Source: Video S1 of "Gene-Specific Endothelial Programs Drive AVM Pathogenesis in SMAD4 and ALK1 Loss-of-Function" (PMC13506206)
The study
The authors ask how loss of SMAD4 or ALK1, two BMP pathway genes mutated in hereditary hemorrhagic telangiectasia, affects endothelial responses to blood flow. They knock each gene down with siRNA in human umbilical vein endothelial cells (HUVECs) and expose the monolayers to laminar flow.

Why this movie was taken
It belongs to the single-population live migration set (Videos S1 to S3: control siRNA, siSMAD4, siALK1). The file has no caption or treatment label; it is most likely the control siRNA, but this is unsure. A HUVEC monolayer in a flow slide is under low shear stress (0.6 Pa). Nuclei carry the live dye Spy505 (shown cyan); cell borders are not labelled. One panel, a field of 3 × 3 tiles with 3 z-slices, one frame every 7.5 min for 48 h; clock at top right. No scale bar, and flow direction is not marked in the frames.

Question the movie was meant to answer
How do the cells of the monolayer move over time under low flow, in which direction and how fast, individually and as a group?

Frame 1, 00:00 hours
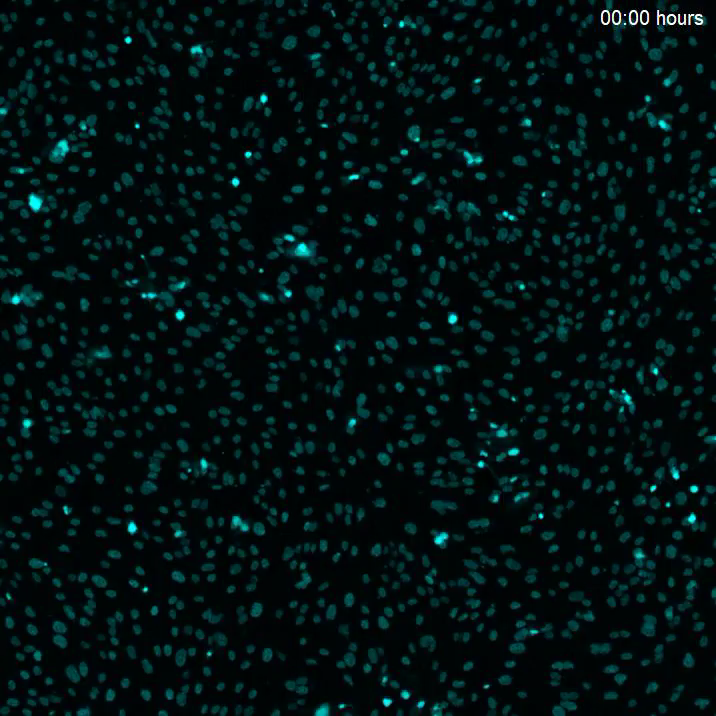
These endothelial cells form a monolayer of the kind that lines a vessel, each held to its neighbours by VE-cadherin junctions, so a cell can move only by shuffling past or pulling along those around it. From other work, endothelial cells sense shear through junctional complexes such as PECAM-1, VE-cadherin and VEGFR2, along with channels such as Piezo1. They then remodel actin and adhesions, polarise and, in many settings, migrate against the flow. BMP9/10 signalling through ALK1 and SMAD4 tunes this response, and its loss underlies hereditary hemorrhagic telangiectasia. The experiment asks how cells move at 0.6 Pa, a low shear; this is probably the control population.

At the start, the layer looks populated throughout and not yet collectively ordered: the oval nuclei, labelled by Spy505, point in many directions. Nuclear size varies, and some of the largest nuclei may be polyploid or senescent. The nucleus-poor patches could be spread cytoplasm or real gaps, since borders are unlabelled. Small, intensely stained bodies probably hold condensed chromatin, from dying or dividing cells; the blurred bright clumps are more likely dead or loosely attached cells lying on the layer. Direction and speed cannot be judged from one frame.

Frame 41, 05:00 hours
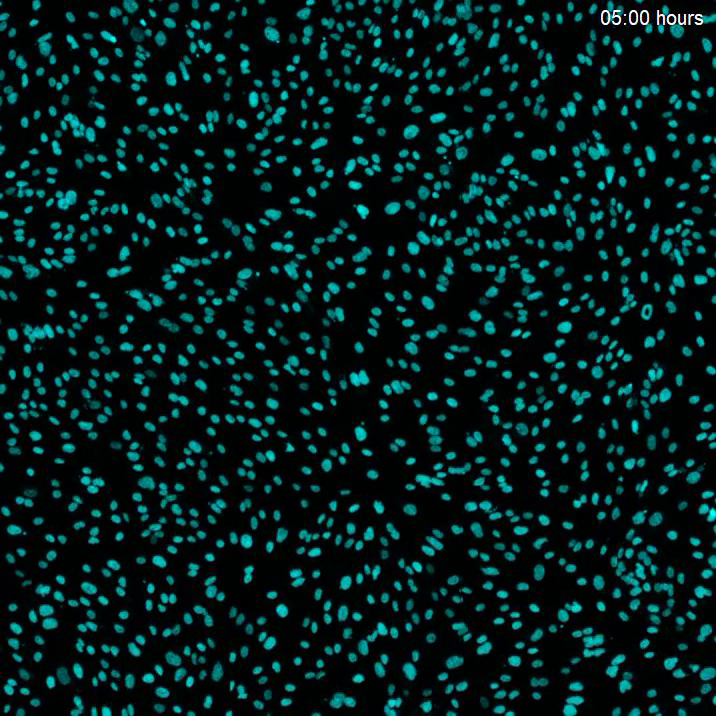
The endothelial layer sheds its loose material, and its cells begin to shuffle past one another without one direction for the whole sheet. Most of the bright clumps and compact bodies have gone within the first quarter of an hour; small specks linger for an hour or two, and most then fade. This supports the reading that many were dead or loosely attached cells, probably washed off by flow, while the layer beneath stays populated.

The surviving cells move unequally. A typical nucleus moves at about 0.6 of its length per hour, a ring-shaped nucleus shifts by less than its own diameter, and some large nuclei travel roughly two nuclear lengths over several hours. Direction seems to depend on size: of the large nuclei that can be followed throughout, about two in three end up to the left of where they began, whereas the smaller ones divide almost evenly. Stage drift would move both alike. Cells held by junctions probably make such moves by exchanging places or tugging neighbours. Nuclei still point many ways and crowded patches persist, so collective alignment is not yet visible.

The steady rise in Spy505 signal probably reflects dye uptake and binding to DNA, so better nuclear visibility should not be read as proliferation.

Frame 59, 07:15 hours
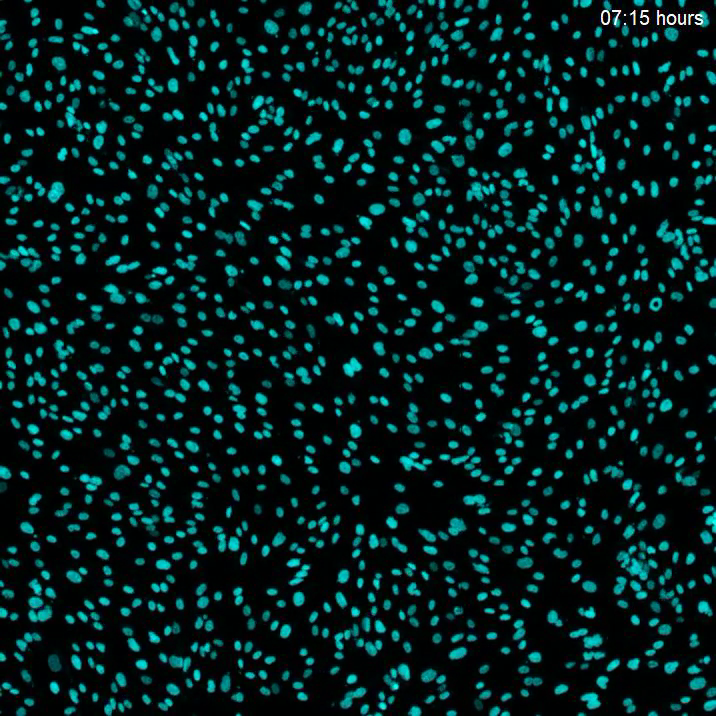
The endothelial cells keep rearranging locally and are now unevenly spread, but the layer as a whole has not taken up a common direction. A large nucleus in the upper part of the layer moves steadily by about two of its own lengths in just over two hours, and several other large nuclei shift less toward the same side. The ring-shaped nucleus, which I had described as nearly stationary, moves about one diameter in roughly the opposite direction.

Neighbouring cells probably pull and steer one another through their junctions, so short-lived local streams arise before any flow-guided migration. By about 06:00 some cells near the upper edge have lined up end to end, with slender, closely spaced nuclei. Elsewhere, nuclei curve around widening nucleus-poor patches, while the crowded cluster low in the layer persists. These patches may be covered by stretched cytoplasm; without labelled borders, gaps cannot be excluded. The local file is not evidence of alignment with flow, because most nuclei still point many ways.

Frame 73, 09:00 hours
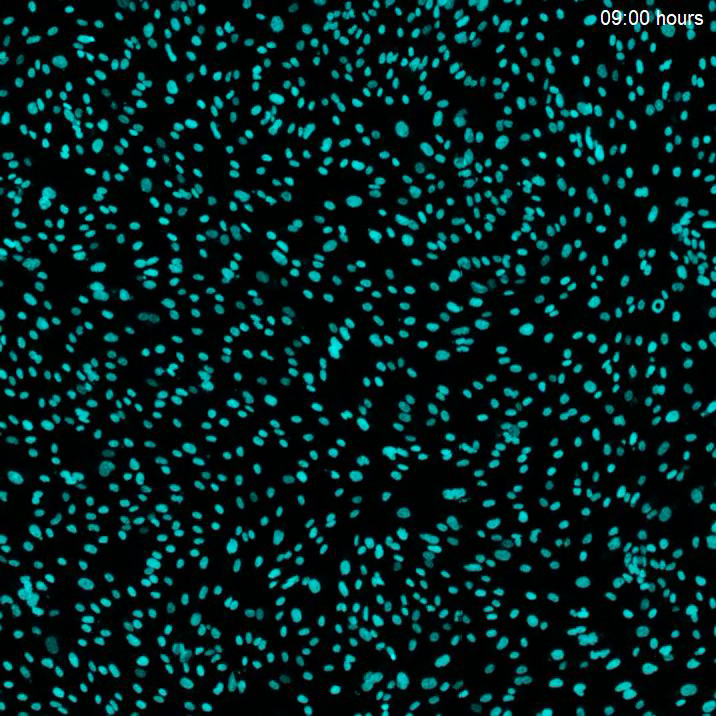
The endothelial cells are still rearranging in local groups, now with a little more persistence. The large nucleus followed earlier keeps going the same way, covering roughly another one to one and a half of its own lengths, and several other large nuclei drift toward that side. Others nearby move the opposite way, so shear has not imposed a common direction.

A crowded group shifts nearly intact by about two typical nuclear lengths, while the dense cluster low in the layer stays put. Its members probably pull one another through junctions. A bright, lobed clump, perhaps overlapping nuclei or a multinucleate cell, roughly doubles its speed after about 08:10, stretches and joins a short file of neighbours. A few other nuclei settle side by side in a row.

The slender file near the upper edge becomes shorter and more compact, which supports transient local order. The ring-shaped nucleus barely moves now, suggesting stop-and-go motion. Nucleus-poor patches change shape as surrounding cells shift.

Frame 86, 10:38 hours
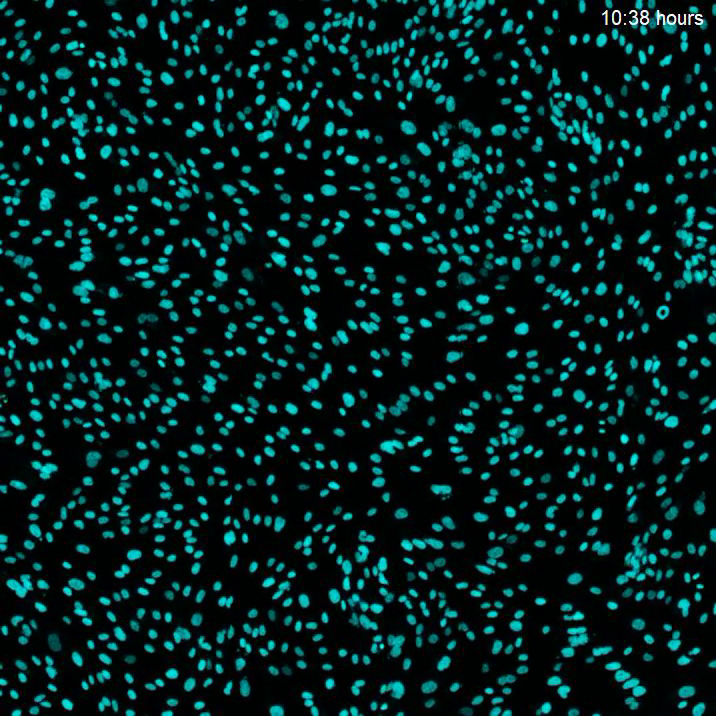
The endothelial cells still migrate in local, mutually steered groups, and the layer has no shared heading. The large nucleus followed earlier keeps its course for nearly two more of its own lengths, and the bright lobed clump travels about four typical nuclear lengths to the same general side. Other large nuclei barely move or go the opposite way, and the ring-shaped one shifts less than a diameter, so persistence still belongs to individual cells.

Packing is being redistributed: the crowded group right of centre loosens from a tight knot into separate nuclei, while close by a stacked trio and its neighbours draw out into an oblique file. The dense cluster low in the layer stays put. Such files probably form as junction-coupled cells follow one another; they differ in orientation, which argues against flow alignment.

A few cells divide amid the migration: two nuclei, at about 09:38 and 10:23, condense to a bar and split into small parallel bars, anaphase chromosomes that then round up as two daughter nuclei.

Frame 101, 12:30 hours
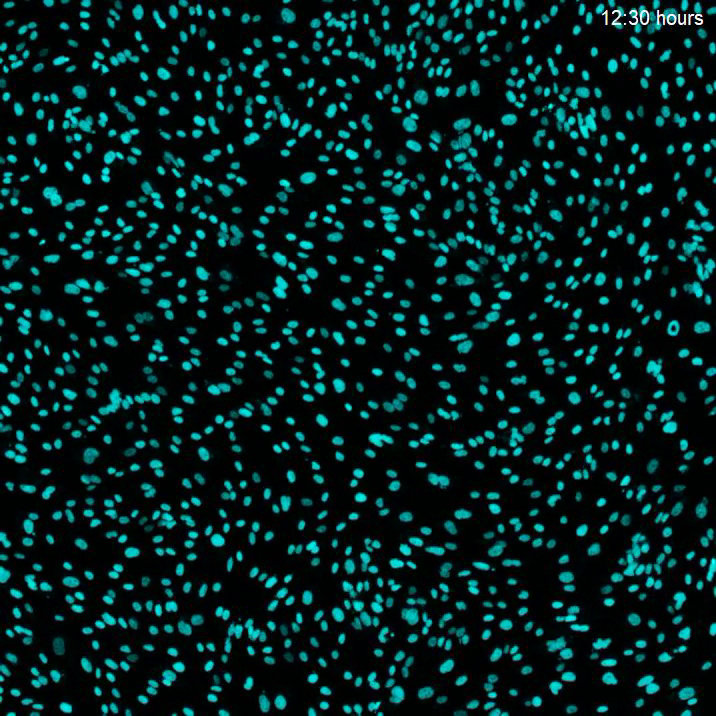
The endothelial layer still behaves like a fluid sheet, making and breaking small groups within an hour or two without adopting a clear common heading. Left of centre, a loose set of nuclei tightens into a knot while neighbours line up beside it in a short row. Meanwhile, the oblique file of large nuclei near the lower right breaks up, and the one near the upper right shortens into a compact cluster. Junction-coupled cells probably follow a neighbour briefly, then slip past it, so these files are unlikely to be early flow alignment. The dense cluster low in the layer remains, perhaps because its cells adhere more strongly.

A bright, elongated clump left of centre travels about four typical nuclear lengths, briefly heading a file of neighbours. The ring-shaped nucleus moves again, by more than a diameter and roughly the opposite way, which supports stop-and-go motility. Taken together, 57% of the nuclei that changed place end up further right, barely more than chance, so any shear bias at 0.6 Pa is still largely hidden beneath local movement.

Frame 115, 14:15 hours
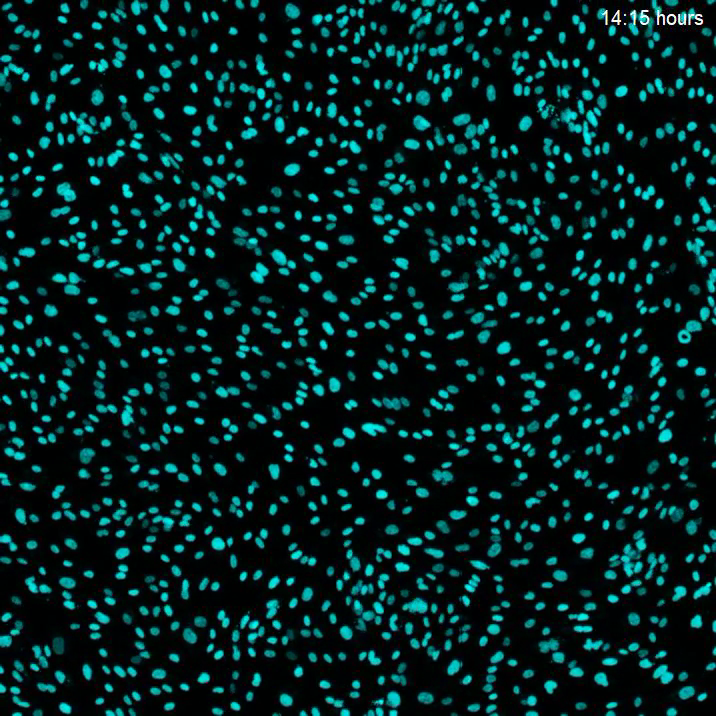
The endothelial layer keeps moving as small streams, some opposed, but a weak shared heading now emerges beneath them: 63% of the nuclei that changed place end up further right, most clearly in the lower left. The average cell gains only about a fifth of a nuclear length, so single cells still look disordered.

The bright lobed clump moves steadily past a nearly stationary large neighbour, covering two to three typical nuclear lengths toward the left. If those nuclei are about 15 µm long, that is roughly 20 µm/h; the typical cell is slower, near 8 µm/h. A large nucleus farther up goes the same general way, while several other large nuclei in the upper layer and the ring-shaped one shift toward the right. Large nuclei as a class divide evenly, so the new bias belongs mainly to smaller ones. Cells sliding past one another must probably remake junctions as they go.

The knot left of centre holds together until about 13:40, then narrows as its row of followers disperses. Meanwhile, short side-by-side rows form right of centre and low in the layer, with differing orientations, so the bias is not yet matched by nuclear alignment. Within the upper-right cluster, a patch of tiny Spy505-positive specks is now present, probably a nucleus fragmenting by apoptosis, though debris cannot be excluded.

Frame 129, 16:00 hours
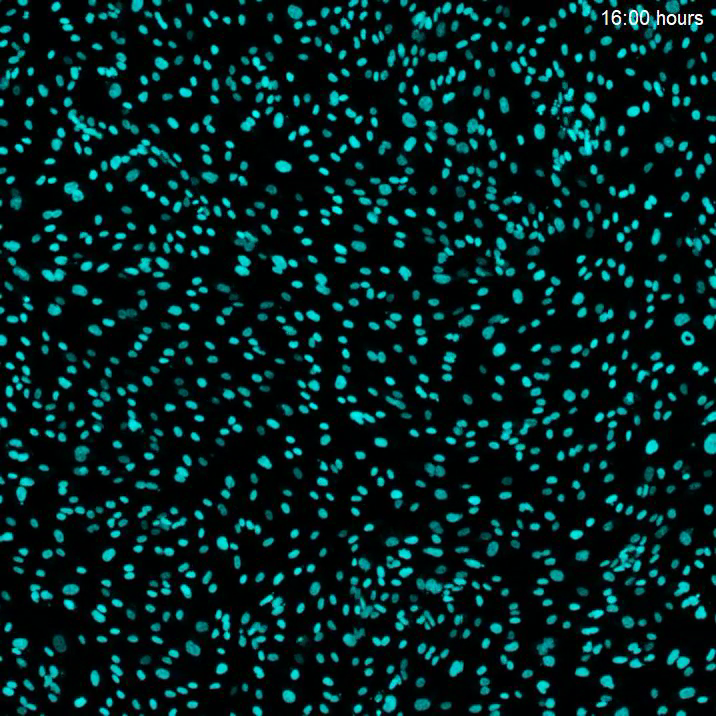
The endothelial layer still reorganises in small groups, but its cells now share a loose sideways drift: two thirds of the nuclei that changed place end up further right, and most parts of the layer move that way on average, fastest low in the layer. Individual paths remain erratic, and nuclei still point many ways, so shared movement appears before any visible alignment. A response to shear is possible, as is mechanical pull from beyond the field.

In the upper left, a crowded group draws out into a slanting file, and nuclei beside it form a curved row. Near the centre, the short side-by-side row slides into a looser oblique line, while a new stack of nuclei assembles to its right. These rows differ in orientation, so they probably reflect local contact between cells.

Cells also separate: two bright, nearly touching nuclei left of centre part mostly by 15:08, one moving while the other hardly shifts. The ring-shaped nucleus is almost still again. The knot right of centre loosens around a nucleus-poor patch, while the upper-right cluster lengthens and some nearby specks persist, leaving their apoptotic origin unproven.

Below centre, one nucleus condenses to a bar at 15:00, splits into two small parallel bars at 15:08 and becomes two separate nuclei: a division, so some cells still proliferate at this low shear.

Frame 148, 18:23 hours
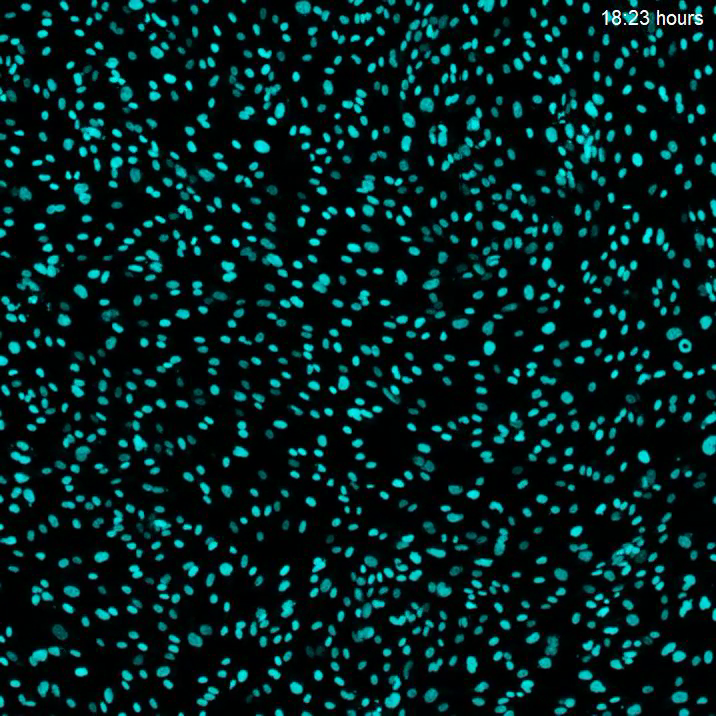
The endothelial layer now has its widest shared movement so far: nearly every part of it drifts to the right, and 69% of the nuclei that changed place end up further that way. The drift is slow, about 0.4 nuclear lengths in nearly two and a half hours, and is easily hidden because a typical cell still wanders at almost 0.5 lengths per hour. It is faster low in the layer than high, which stage drift would not produce. Flow guidance is a plausible cause, but the flow direction is not marked.

A burst of division also begins. At least eleven nuclei scattered across the layer condense into a plate and split into two small bars that become daughters, far more than in the hours before. Cells may have re-entered the cycle together after the change to flow or fresh medium.

Within the drift, crowding is still traded between regions. Near the centre a nucleus-poor patch opens and widens from about 17:15, while the bright cluster on its opposite side stays put; the patch right of centre narrows as nuclei close in. A true gap cannot be excluded. The large nucleus left of centre in the upper layer and a bright one lower down each travel about two of their own lengths on diverging courses, so individuals still go against the trend. The ring-shaped nucleus barely moves.

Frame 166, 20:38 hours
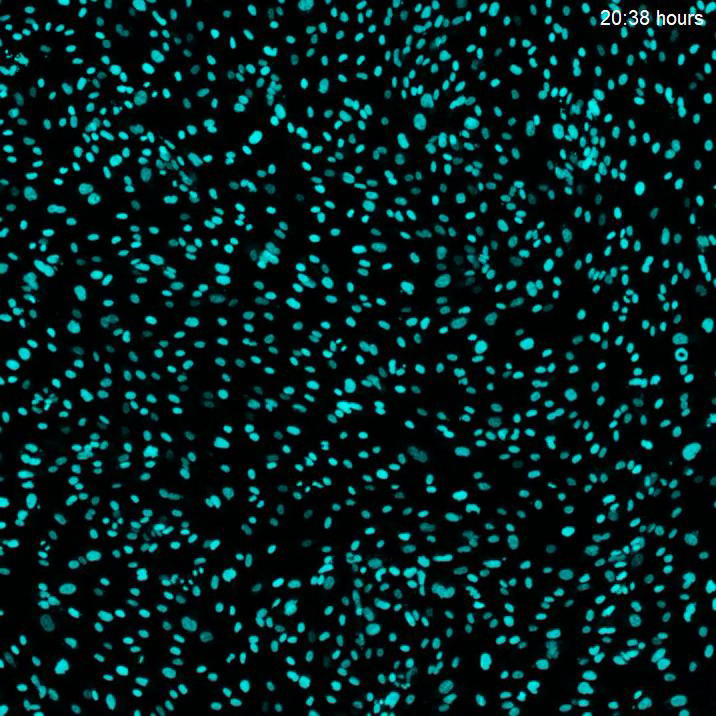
The endothelial cells keep their shared rightward drift: almost every part of the layer joins it, and 72% of the nuclei that changed place end up further right, the large ones now as often as the rest. The sideways heading of large cells in the lower right belongs to this wider trend. There the very large nucleus at the margin and a bright one nearer the centre each travel roughly one to two of their own lengths, while large neighbours stay put. Cells also slow, to about 0.45 nuclear lengths per hour against 0.6 in the first hours. A response to shear is now plausible, though the flow direction is unknown and nuclei remain mostly unaligned.

Division continues at the same high rate, with at least eleven scattered events. One is a bright nucleus above the oblique crowded group on the lower right, which narrows to a bar by 19:08 and has separated into two daughters by about 19:23. That crowded group meanwhile loosens steadily as overlapping nuclei separate and relieve packing.

New clusters of tiny Spy505-positive specks, including one at the upper-left edge, are probably apoptotic fragments, but debris remains possible. New cells and lost cells probably offset each other, because the number of nuclei hardly changes. The ring-shaped nucleus shifts by less than a diameter.

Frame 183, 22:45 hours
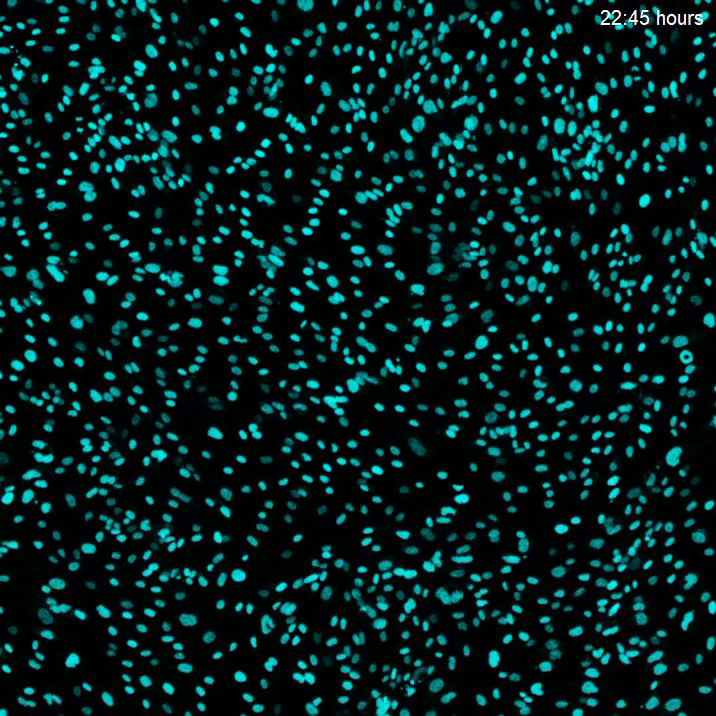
The endothelial cells are at the height of their division burst: at least thirteen nuclei split in these two hours, scattered through the layer. Near the centre, two small parallel bars at 20:38 become two ordinary nuclei, and further divisions follow beside them at about 21:00 and 21:23. Scattered rather than clustered timing and place suggest that many cells reached mitosis together, not that one patch was stimulated.

The layer still drifts to the right, though more slowly: 68% of displaced nuclei share that heading. Against this background, cells left of centre in the upper half assemble into several short files that slant the same way, beginning around 21:45 and clear by 22:23. Within them, many Spy505-labelled nuclei lie side by side with their long axes across the file, so the file's own direction is not that of nuclear elongation. Neighbouring cells may be drawing one another into step, or freshly made daughters may add to the rows. Without the flow direction this cannot be called alignment, and nuclei elsewhere still point differently.

The bright cluster and a large nuclear pair in this region barely move as smaller neighbours rearrange around them, perhaps because they adhere more firmly. In the right-lower region the very large nucleus continues sideways by about its own length, but bright neighbours hardly shift. The ring-shaped nucleus moves by less than a diameter.

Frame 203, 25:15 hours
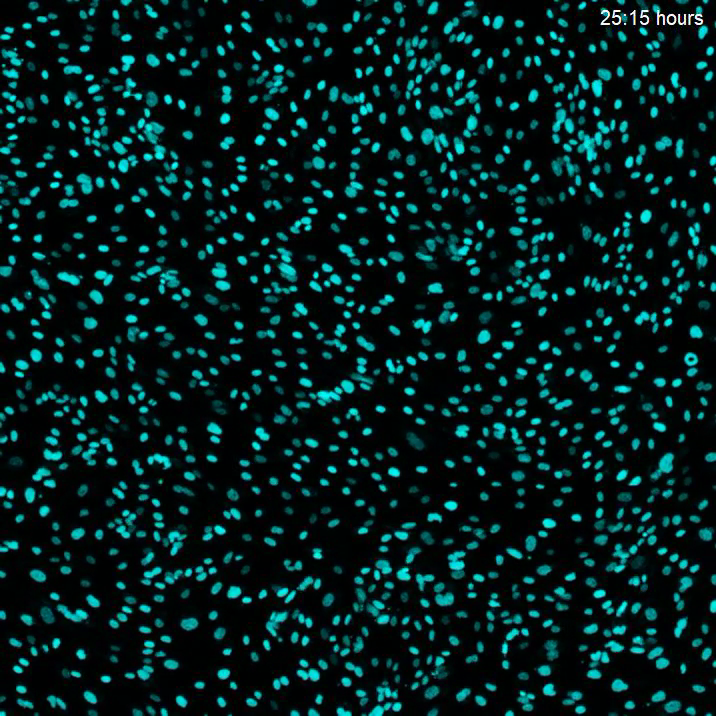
The endothelial layer lets go of the shared slant it had just built, so that order was local and lasted only a few hours. Left of centre in the upper half, some slanting files have dispersed and one now runs more steeply. Meanwhile, new short stacks appear in the upper right, where cells right of the crowded cluster had been loosely scattered. Cells probably fall into step with neighbours briefly, then lose them.

The layer's slow rightward drift outlives these files: 65% of displaced nuclei still end up further right, in most parts of the layer, although the average advance is only about a quarter of a nuclear length. The files and the drift are therefore separate things, and the loss of the files does not argue against an influence of flow. Cells continue to slow, to about 0.4 lengths per hour, and divisions become rarer, with five clear ones, so the burst is subsiding.

In the lower right, cells form an oblique file by about 23:38, clearest near 24:00, which then loosens. Near the centre, the bright cluster opens into a short oblique row, suggesting that even crowded cells can slide apart. The very large nucleus at the right-lower margin and the ring-shaped one move less than their own lengths.

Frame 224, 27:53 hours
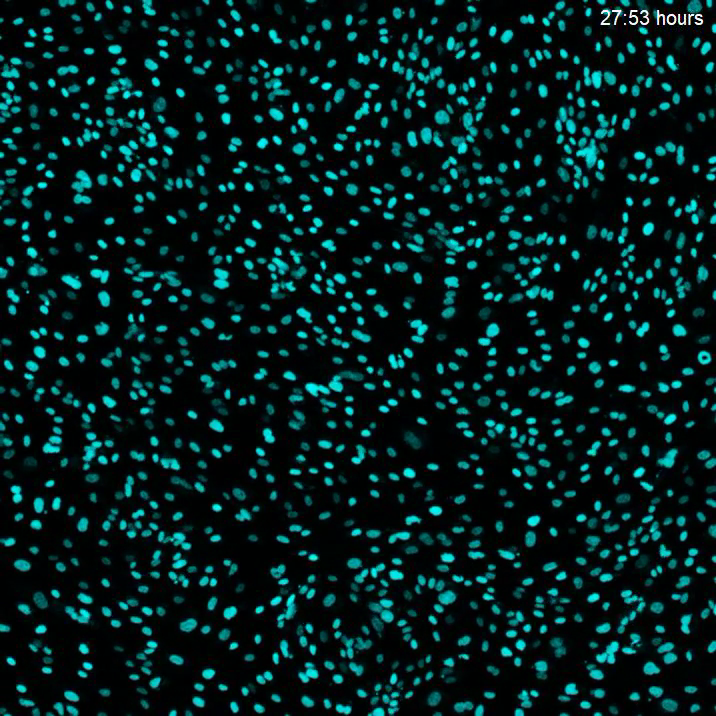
The endothelial layer keeps exchanging short-lived local order while its weak common drift persists: 63% of the nuclei that changed place end up further right. Nuclear orientation also begins to favour one axis. About 42% of elongated nuclei now lie within 30 degrees of the left-right axis, against 37% at 12:30 and a third expected by chance. This is slight, and could be an early alignment with flow if the flow runs that way.

Right of centre in the upper half, a column of stacked nuclei holds until about 26:08, then spreads sideways and is gone by 27:00. Just below and nearer the centre, a large nucleus shifts by about its own length and heads a new short stack, clear by 27:30. The crowded group between them persists, with flattened nuclei lying obliquely side by side. Cells probably regroup as their traction partners change, so one file dissolves while another forms nearby.

Anchored cells sit beside mobile ones: several large nuclei in the upper centre and the large pair left of centre hardly move, whereas the ring-shaped nucleus resumes, shifting about one diameter in the common direction. The crowded upper-right cluster also persists. A few cells still divide, at least six.

Near the upper centre, a hazy, uneven clump appears by 26:30, with a few bright specks around 27:00. It may be a dying cell, though passing debris is possible.

